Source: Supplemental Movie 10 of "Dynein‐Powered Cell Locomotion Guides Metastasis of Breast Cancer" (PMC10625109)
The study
The authors ask how myosin and microtubule motors contribute to the migration of breast cancer cells, using drugs on cells placed on printed collagen patterns. The cells here are MDA-MB-231, a metastatic human breast cancer line. The pattern is a rhomboid grid of 1 µm wide collagen type-1 lanes, 15 µm apart, crossing at 22°, on soft (8.6 kPa) or rigid (55 kPa) gel. The grid is not visible in these frames.

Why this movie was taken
It belongs to the reversed treatment sequence, vehicle first and then the dynein inhibitor dynarrestin (DA, 50 µM). Top row: control (DMSO). Bottom row: +DA. Left half: soft grid; right half: rigid grid. Each condition has a wider view with a yellow track (computed path of the cell centroid, already drawn in full in the first frame) and a zoom that keeps one cell's centroid stationary. Transmitted light (phase contrast), no fluorescent marker. One frame is 1 min; no clock is printed. Scale bars are given as 20 µm (track panels) and 50 µm (zooms), possibly swapped.

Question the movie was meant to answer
How do cell shape and migration compare with and without the dynein inhibitor, on soft and rigid grids?

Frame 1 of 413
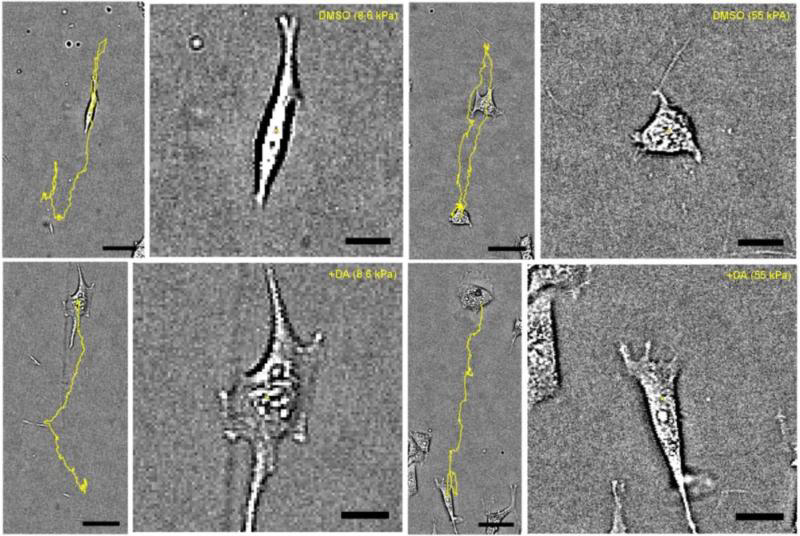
Each of these MDA-MB-231 cells crawls by gripping collagen lanes through integrins, with actin polymerisation pushing protrusions along the lanes while myosin II contraction pulls in the body and tail. Crossing lanes can offer competing directions, so a cell may stretch along one lane or span several. Microtubules and their motors add a second force system. Dynein, the minus-end-directed motor, carries cargo and, when anchored at the cortex, pulls on microtubules and helps position the centrosome and nucleus. Dynarrestin impairs dynein's binding to microtubules, so the comparison asks how its loss alters shape and migration on soft and rigid gel.

At this point the soft control cell is a slender spindle with a forked tip, probably aligned with one lane direction. The rigid control cell is compact and roughly triangular, with short corner protrusions and one long, thin fibre. The dynarrestin cell on soft gel has a broad body, long processes at both ends and side branches, probably gripping several lanes. Its rigid counterpart looks polarised, a fingered, wide end tapering to a thin tail, which suggests a front and rear. One cell per condition at a single time cannot separate drug effects from ordinary variation, and the pre-drawn tracks show paths yet to be travelled.

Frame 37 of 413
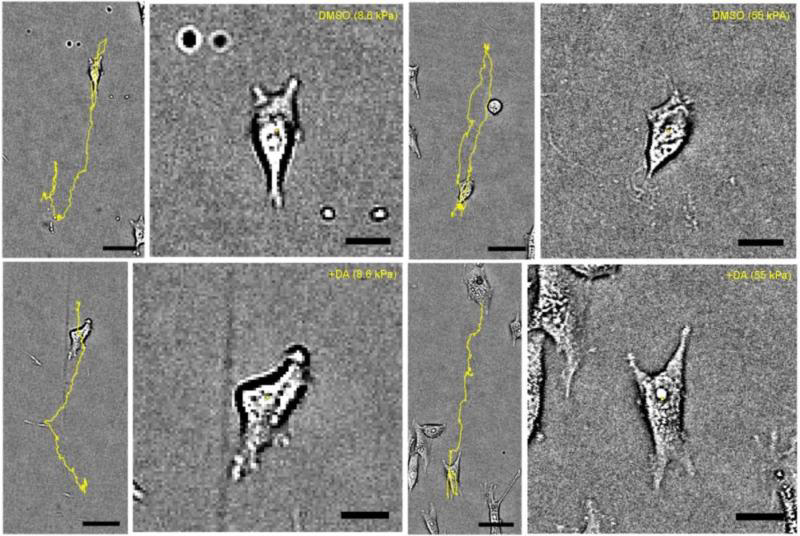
All four cells let go of old adhesions, re-form protrusions and travel, but they do it through different shapes. The soft control cell keeps one forked leading end, probably gripping neighbouring lanes, while its tail draws in. The spindle shortens to a teardrop and advances about 55 µm (reading the track-view bar as 50 µm, the only choice that fits both magnifications), as expected when myosin II contraction releases the rear. The rigid control cell elongates and moves about 35 µm toward its former thin fibre, leaving fine threads behind. A neighbour on its drawn path rounds up, probably for mitosis, though detachment is possible.

With dynarrestin, the soft-gel cell's lower process shortens first. Its thin upper strand comes free between frames 25 and 26 and recoils within about six minutes, as if held under tension, and the body ends about 40 µm from its start, away from that strand. The rigid-gel cell draws its tail in by frame 19, which carries it about 30 µm toward its fingered front, then extends prongs at both ends. Contraction, protrusion and rear release clearly persist; weakened microtubule-based polarity could explain the two-ended shape, but so could competing lanes.

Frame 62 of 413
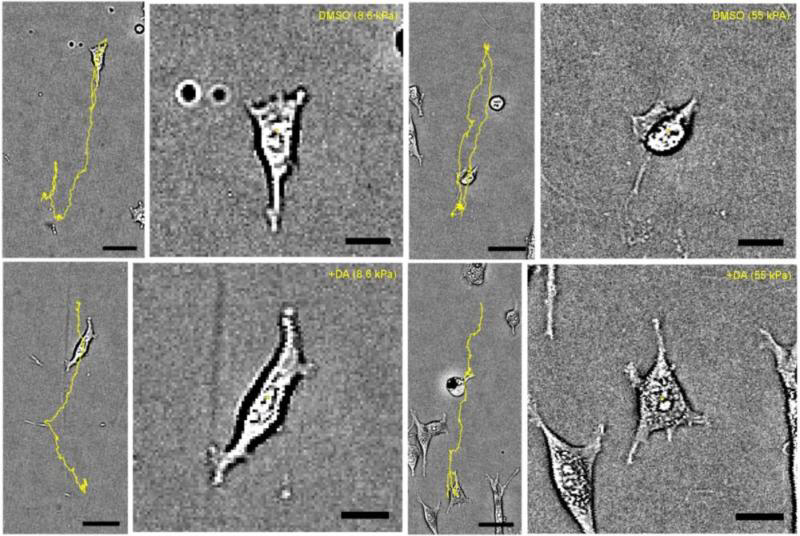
The two control cells keep one front, while the dynarrestin cells keep rebuilding opposing ends. The soft control cell advances about 22 µm, less than half its length. Its tail withdraws by frame 45, then re-forms; from about frame 54 the tip stays put while the body moves on, so the tail is drawn out, probably held by rear adhesions. The rigid control cell pulls in its rear and rounds its body by frame 45, trailing a thin strand as prongs persist ahead, and creeps forward about 16 µm.

The dynarrestin cell on soft gel re-stretches into a spindle with processes at both ends, yet still shifts about 17 µm, no less than the rigid control. The rigid one reverses. It elongates, narrows to one upper spike, then collapses toward its lower end by about frame 52, moving back some 30 µm and cancelling its first advance. Within minutes it sprouts prongs all round, including upward again. This is its second collapse and re-spreading, so contraction and protrusion work, but direction is not retained here. Dynein loss may weaken that memory, though control cells could also hesitate at lane crossings.

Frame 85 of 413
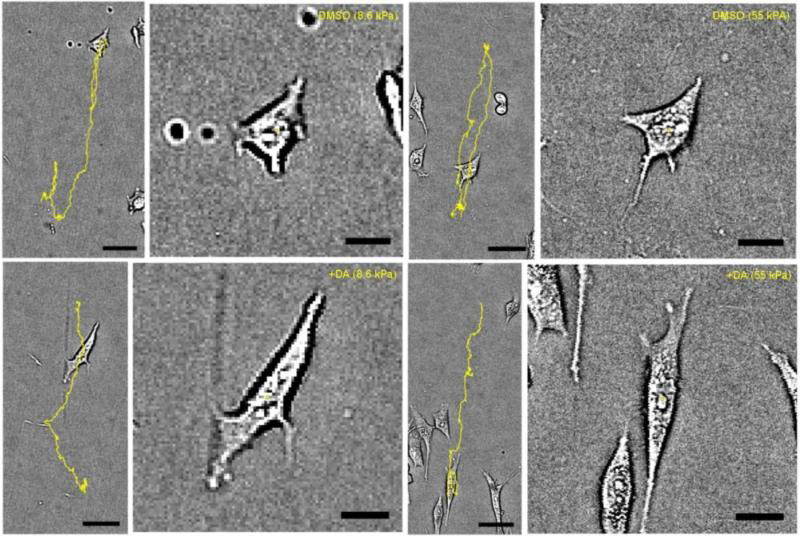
The dynarrestin cell on rigid gel resolves its many-pronged spread shape into one long axis. Two upper prongs persist from about frame 66 to 81 and its side prongs withdraw. By frame 85 one upper process dominates, opposite a long tail, and the body has moved about 15 µm toward the upper end. This tempers my earlier remark that direction is not retained: the cell can hold an axis for about 20 minutes under the drug, probably helped by lane guidance. The dynarrestin cell on soft gel lengthens its upper process, which thickens by frame 81, while its lower end broadens and branches. It nonetheless moves about 14 µm toward the lower end, close to the soft control's 17 µm, so a two-ended shape does not by itself stop travel.

The soft control's tail stretches until about frame 77, then retracts rapidly after frame 81, leaving a compact, several-cornered body. This fits rear adhesions failing under contraction. The rigid control re-flattens from about frame 81, keeping its trailing strand, and moves least, about 8 µm. Its rounded neighbour elongates at about frame 78 and pinches into two lobes by frame 81, so that rounding was mitosis.

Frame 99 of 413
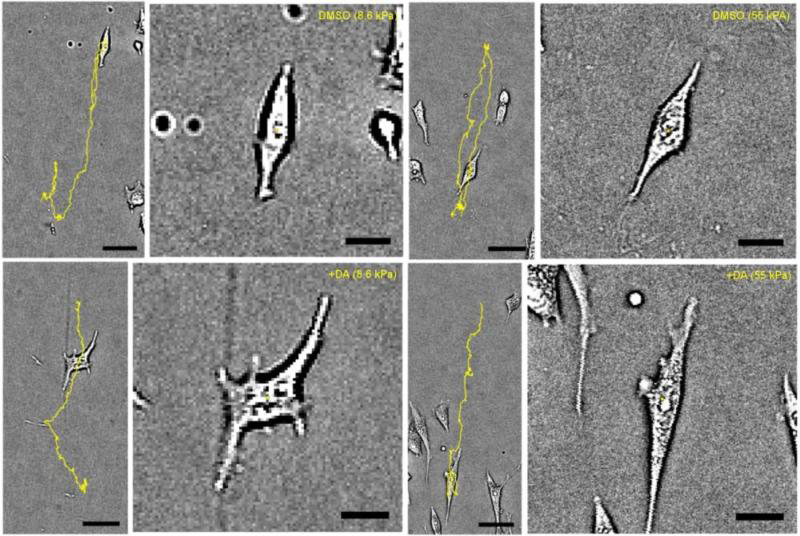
Both control cells resolve several competing protrusions into one long axis. The soft control drops its side corners between frames 87 and 90 and becomes a spindle, then builds a second, slightly flared end opposite its former front. Its advance stops at about frame 92 and by frame 99 the body has moved back nearly 10 µm, so the new end is already becoming the front. The rigid control withdraws its side prongs by frame 90 and its trailing strand shortens and thickens, leaving a tapered spindle that hardly travels. Unsupported side adhesions probably yield to contraction while lane-aligned ones hold. My earlier view that controls keep one front was too broad. Beside the rigid control, the mitotic pair begins to re-spread.

The dynarrestin cell on soft gel becomes broader. Its upper process shortens until frame 90, then re-extends as a narrow arm while the body broadens and sprouts side prongs, probably gripping several lanes. The rigid dynarrestin cell keeps its axis and moves about 11 µm toward its upper end; a shrinking side prong falls back along its flank, as if the body slides past an anchored site. Under this drug, directed crawling therefore remains possible.

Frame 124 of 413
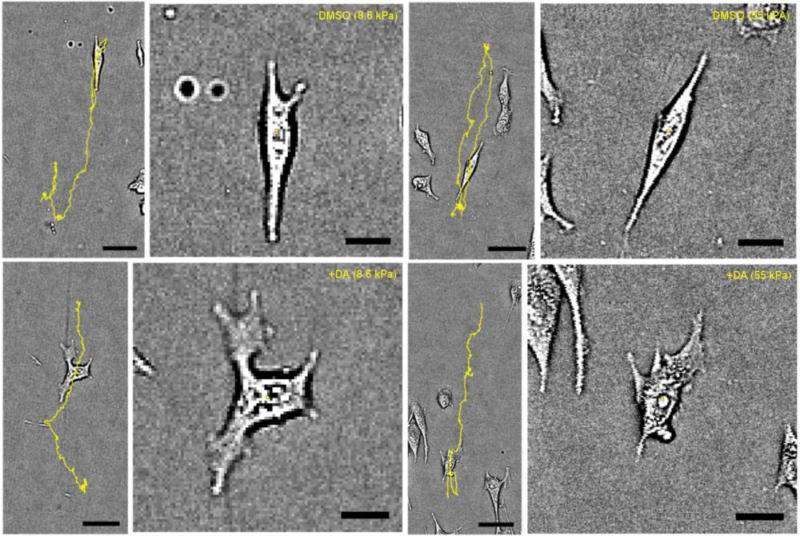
The soft control cell carries through the reversal that began near frame 92. Its former front withdraws to a blunt end by frame 103, then repeatedly re-extends and shortens, while the new opposite end forks, lengthens and leads the body back about 19 µm. By frame 124 the cell is a long spindle, with a thin forked trailing end. Polarity has probably flipped rather than been lost, so controls too can change direction. The rigid control only slims and lengthens, moving about 6 µm, while the two daughters beside it spread and elongate.

The dynarrestin cell on soft gel loses its long arm between frames 103 and 107, a snap that fits sudden adhesion failure under stored tension. Its neighbouring prongs then spread slowly into a thin, two-tipped sheet, while the lower process stays attached. The body still shifts about 14 µm toward that lower process, away from the new sheet. The rigid dynarrestin cell sprouts prongs from frame 116, then rapidly draws in its tail after frame 120, and its centroid moves about 20 µm forward over the interval. Round blebs at the rear suggest strong contraction. Rear release therefore persists with the drug, but its single axis has broken up again.

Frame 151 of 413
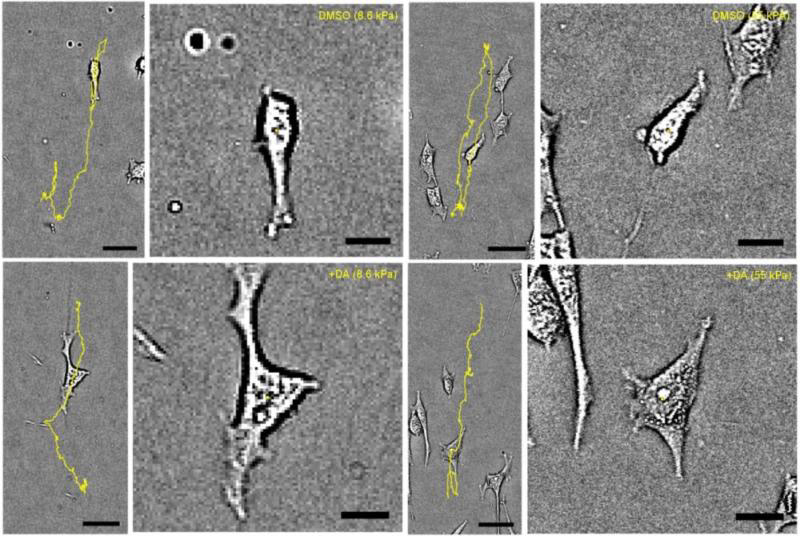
Both control cells now turn rear release into travel. The soft control draws in its forked former front by about frame 138, making a blunt rear, then advances steadily along the reversed direction behind a narrow, knobby-tipped process. The new polarity has therefore held for about an hour. The rigid control stays a stretched spindle until about frame 142. Its tail then thins and gives way, its body shortens toward the upper end, and a faint strand remains, probably a retraction fibre on old adhesions. Blebs now bulge from its rear and flank, so the blebs I noted in the rigid dynarrestin cell are not specific to the drug and more likely mark strong contraction. Its dividing neighbour's daughters move apart but stay joined by a thinning strand, probably the uncut bridge of cytokinesis.

The dynarrestin cell on soft gel draws its two-tipped sheet into a long arm and pulls in a side prong after frame 147. Opposing ends hold its body, which shifts only about 8 µm. The rigid one stops blebbing, flattens, and regrows a lower process opposite its persistent upper prong. It still moves about 19 µm toward that prong, as far as the controls, so losing the tail did not stop its travel.

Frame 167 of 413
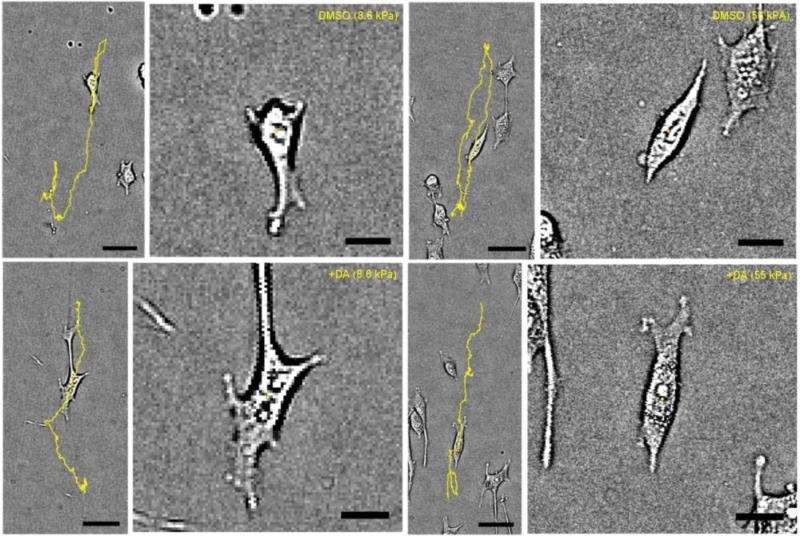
The rigid-gel dynarrestin cell rebuilds a single front. It drops its side prongs between frames 154 and 156 and narrows to a spindle. Its upper end then forks, and a thin, concave sheet spreads between the tips, probably actin-driven membrane stretched between two gripped lanes. The body continues that way, about 13 µm in 16 minutes. Dynein inhibition still permits repolarisation.

The soft control extends a rear spike, stretches it as the body moves on, then snaps it back between frames 162 and 164. Its forking lower front stays attached, another cycle of stretch and release. The rigid control mostly stops blebbing and lengthens into a spindle, leaving its old strand behind, which curls as if freed from its anchorage.

The soft dynarrestin cell moves about 12 µm away from its long arm's far end, and the arm thins to a narrow tether that still ends in a small spread tip, while a new side prong grows. Its speed, about 0.75 µm/min, lies between those of the two controls, so the tether yields or lengthens rather than holding the body in place.

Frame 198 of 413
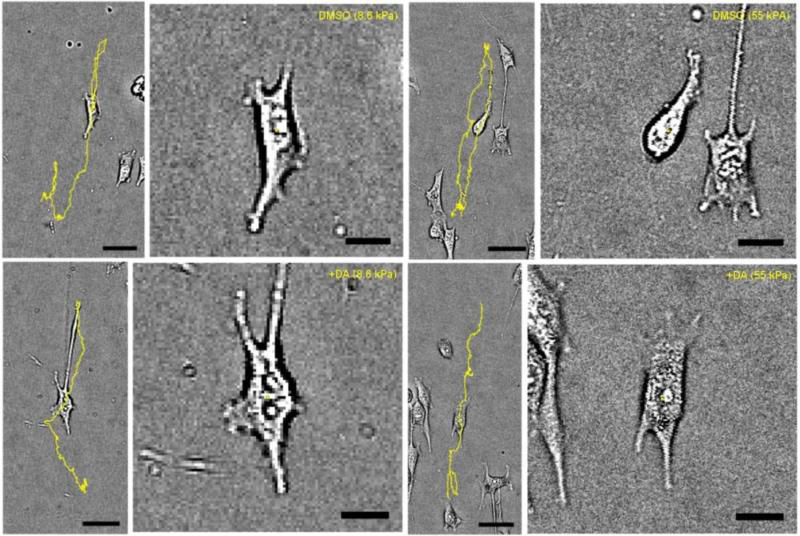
The rigid-gel dynarrestin cell now collapses without losing its direction. Its tail draws in by frame 172, and the body re-lengthens, then rounds up by frame 183. The thin upper prongs stay out throughout, and the body moves about 36 µm toward them. By frame 188 it has re-spread as a single cell with two new lower prongs, so the rounding was not a division. Front adhesions probably anchored the contraction, which weakens my early idea that each collapse erases polarity.

The soft dynarrestin cell is drawn out from both ends. Its body moves about 28 µm toward the lower end, while the far tip of the long arm leaves its old site and crawls the other way, narrowing as it goes. The tether between them therefore lengthens because two ends lead in opposite directions, not because a fixed anchor gives. It also drops its side prong after frame 188 and grows a second upper arm.

The soft control advances about 38 µm; its lower fork's side branch falls back along the flank, probably a fixed grip being passed, while rear prongs trail. The rigid control withdraws its tail after frame 188, becoming a teardrop that has advanced nearly 30 µm behind a knobby upper process.

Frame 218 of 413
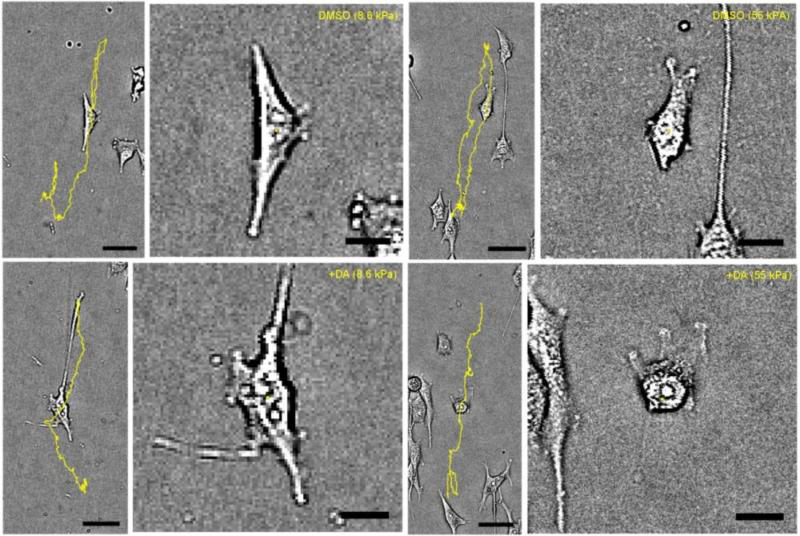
The rigid-gel dynarrestin cell repeats its stretch-and-collapse cycle while keeping its direction. It narrows, spreads a concave sheet between two upper prongs by frame 205, and draws in its lower tail. Between frames 215 and 218 the body abruptly rounds up behind three thin prongs. The body has again moved toward those prongs, about 35 minutes after the previous rounding. Contraction against a held front is therefore probably one way this cell travels under the drug.

The soft dynarrestin cell loses its second upper arm as a separate process after frame 215, by withdrawal or merging. Its body broadens sideways with several prongs, while the long tether holds and net movement stays small.

The soft control's rear prongs resolve into one tip that stays almost put while the front advances. The cell stretches into a triangular spindle, its straight side probably along one lane. The rigid control regrows a pointed tail, retracts it after frame 215, and advances behind a forked front.

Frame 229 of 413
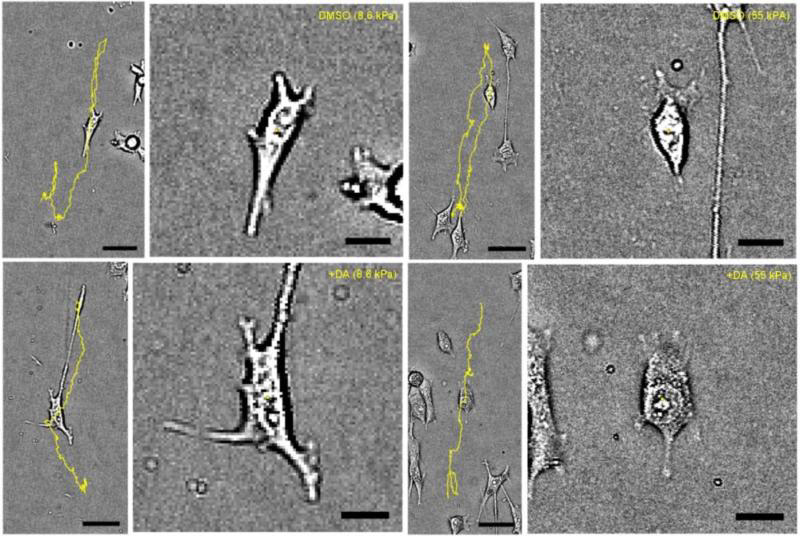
The rigid-gel dynarrestin cell recovers from its latest contraction by re-spreading toward the prongs that stayed out. It briefly extends a side corner around frame 222, regrows a lower tail by frame 225, then flattens into a broad single cell whose body reaches most of the way to those prongs. This supports contraction against a held front, and the cell again has not divided.

The soft control repeats stretch and release: a flank prong lengthens backward, then after frame 227 the long rear tip snaps in, leaving a short two-pronged rear while the front stays extended. A round body drifting in through the medium settles over its neighbour, so that is not mitotic rounding.

The rigid control stretches between a concave, two-pronged front and a pointed tail. After frame 227 it contracts into a compact lens, leaving only faint threads ahead. It advances about 17 µm in 11 minutes, its fastest stretch so far.

The soft dynarrestin cell finds a new hold. Its side process joins a thin fibre that has lain on the gel since the first frame, probably loose material rather than part of this cell. Its lower end broadens, and the tether's far tip swells and keeps moving away from the body, so the tether goes on lengthening from both ends.

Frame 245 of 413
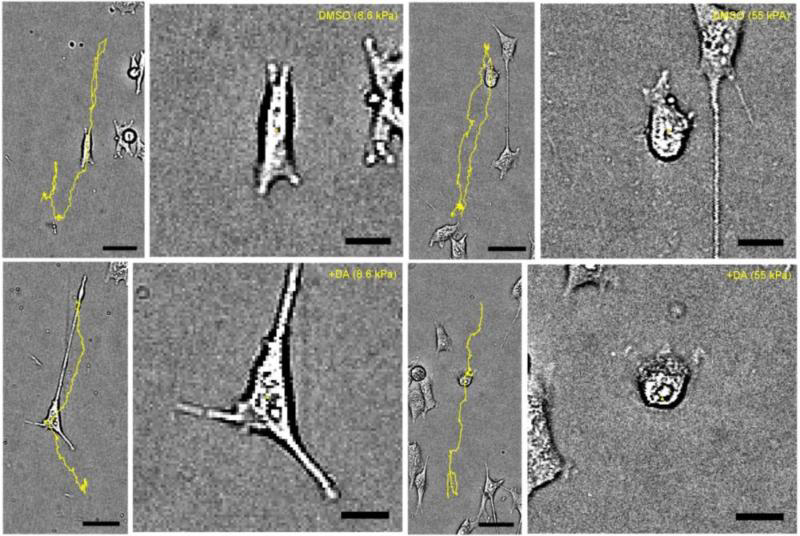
The rigid-gel dynarrestin cell completes another stretch-and-contract cycle, again toward its held front. Its upper prongs spread until about frame 234, its body narrows to a tailed spindle by frame 237, and it rounds up by frame 240, drawing in the tail. The body has advanced about 24 µm, and the gap since the last collapse is about 22 minutes rather than 35. Front adhesion and rear contraction thus still cooperate under the drug, without a fixed rhythm.

The soft dynarrestin cell loses its shorter upper prong only between frames 242 and 245, leaving three arms: the tether, a slimmer and longer lower arm, and the side arm lying along the fibre. The body moves about 10 µm, partly sideways toward that fibre, while the tether's swollen tip moves about 14 µm the other way. Since frame 167 the tip has travelled some 70 µm, about 0.9 µm/min, as fast as a whole cell here. It therefore behaves as a second leading end.

The soft control stretches its rear into one tip, pulls it in after frame 240, and advances more than 30 µm. By frame 245 a thin, concave sheet spans its forked front. The rigid control regrows its upper process, rounds off its tail by frame 240 and moves about 23 µm upward, so this cycle is not specific to dynein inhibition.

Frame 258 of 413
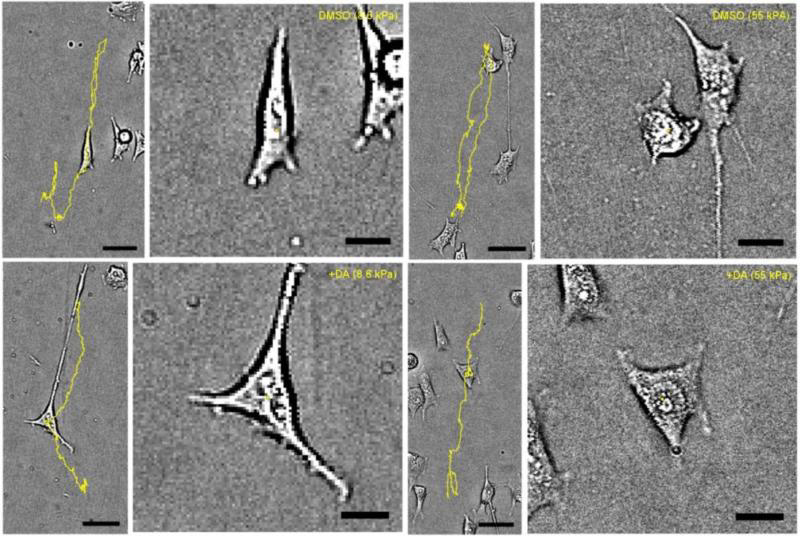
The rigid-gel dynarrestin cell quickly rebuilds a front and rear after its contraction. It flattens by frame 249, sends prongs out all round by frame 251, then keeps two upper ones and a single tail from frame 254. The concave edge between the upper prongs suggests membrane under tension between two gripped lanes. Selection of one axis within about ten minutes shows that repolarisation can still be fast under the drug, perhaps because the old front contacts survived.

The dynarrestin cell on soft gel pulls its body into a three-cornered shape as its side arm shortens and broadens at the base. Its tether tip meanwhile creeps outward, so balanced tension still limits travel.

The soft control merges its rear prongs into one tip that is drawn out as the body moves slightly forward, loading another stretch. The rigid control creeps up beside its neighbour and, by frame 258, spreads a side lobe toward it and a lower prong, losing its single axis. Contact might redirect it, but touching is not clear.

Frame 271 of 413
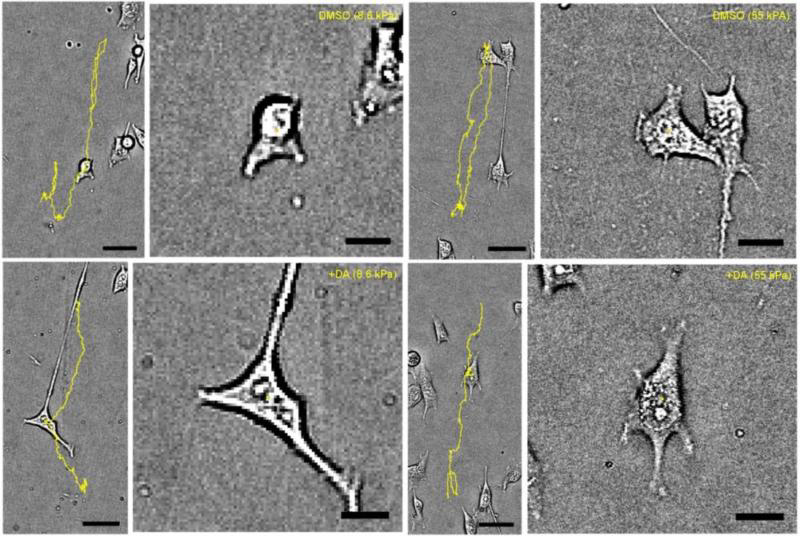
The soft control spends the tension stored in its stretched rear. The long tip draws in over frames 258-262, a short spike re-forms, and after frame 269 that too gives way, rounding the back. The two front prongs stay attached with a concave edge between them, and the body advances toward them, so contraction is again working against a held front.

The rigid control's side lobe becomes a broad process that reaches its neighbour's lower body by frame 269. The contact I could not confirm earlier now looks real, though the process may lie over or under the neighbour. The neighbour draws in its upper process, leaving a thin strand; its timing hints at a contact response without proving one.

The rigid dynarrestin cell drops one front prong between frames 262 and 265 and narrows onto the other, then broadens with several rear and side prongs while barely advancing. Its soft counterpart keeps three arms and extends the lower one, so opposed pulling still limits travel.

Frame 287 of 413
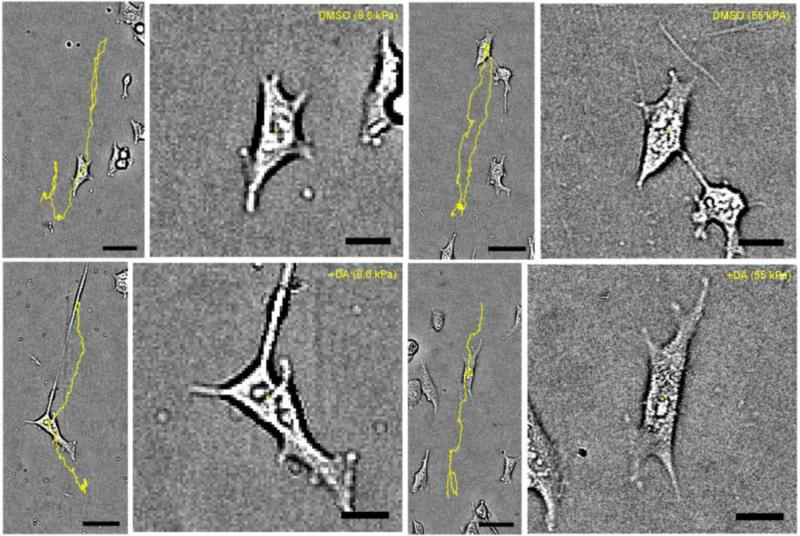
The rigid control and its neighbour part while still joined, which strengthens the case for real contact. The neighbour, one of the two daughters of the earlier division, withdraws its upper end and rounds by frame 276. Its body then retreats along its long tail, which is the thin link to its sister, still intact more than three hours after they pinched apart. The link snaps only between frames 286 and 287. Pull from the sister could thus explain the retreat as well as contact-induced repulsion. In other cells such bridges are under tension from both daughters, and strong pulling delays their cutting (PMC9730121). The control's side process is drawn into a thin, straight bridge that still holds at frame 287. The control drops most of its lower prongs and narrows, moving about 9 µm upward.

The rigid dynarrestin cell rebuilds a long axis. Its upper tip forks until about frame 279, then one branch dominates while the rear prongs resolve into a lower tail. The body barely advances, so this is probably another stretch before contraction.

The soft control regrows two rear prongs and merges its front into one process, pausing its advance. The soft dynarrestin cell thickens its lower arm. Its tether thins along the middle until only a faint thread joins a thick stump to a thick outer part.

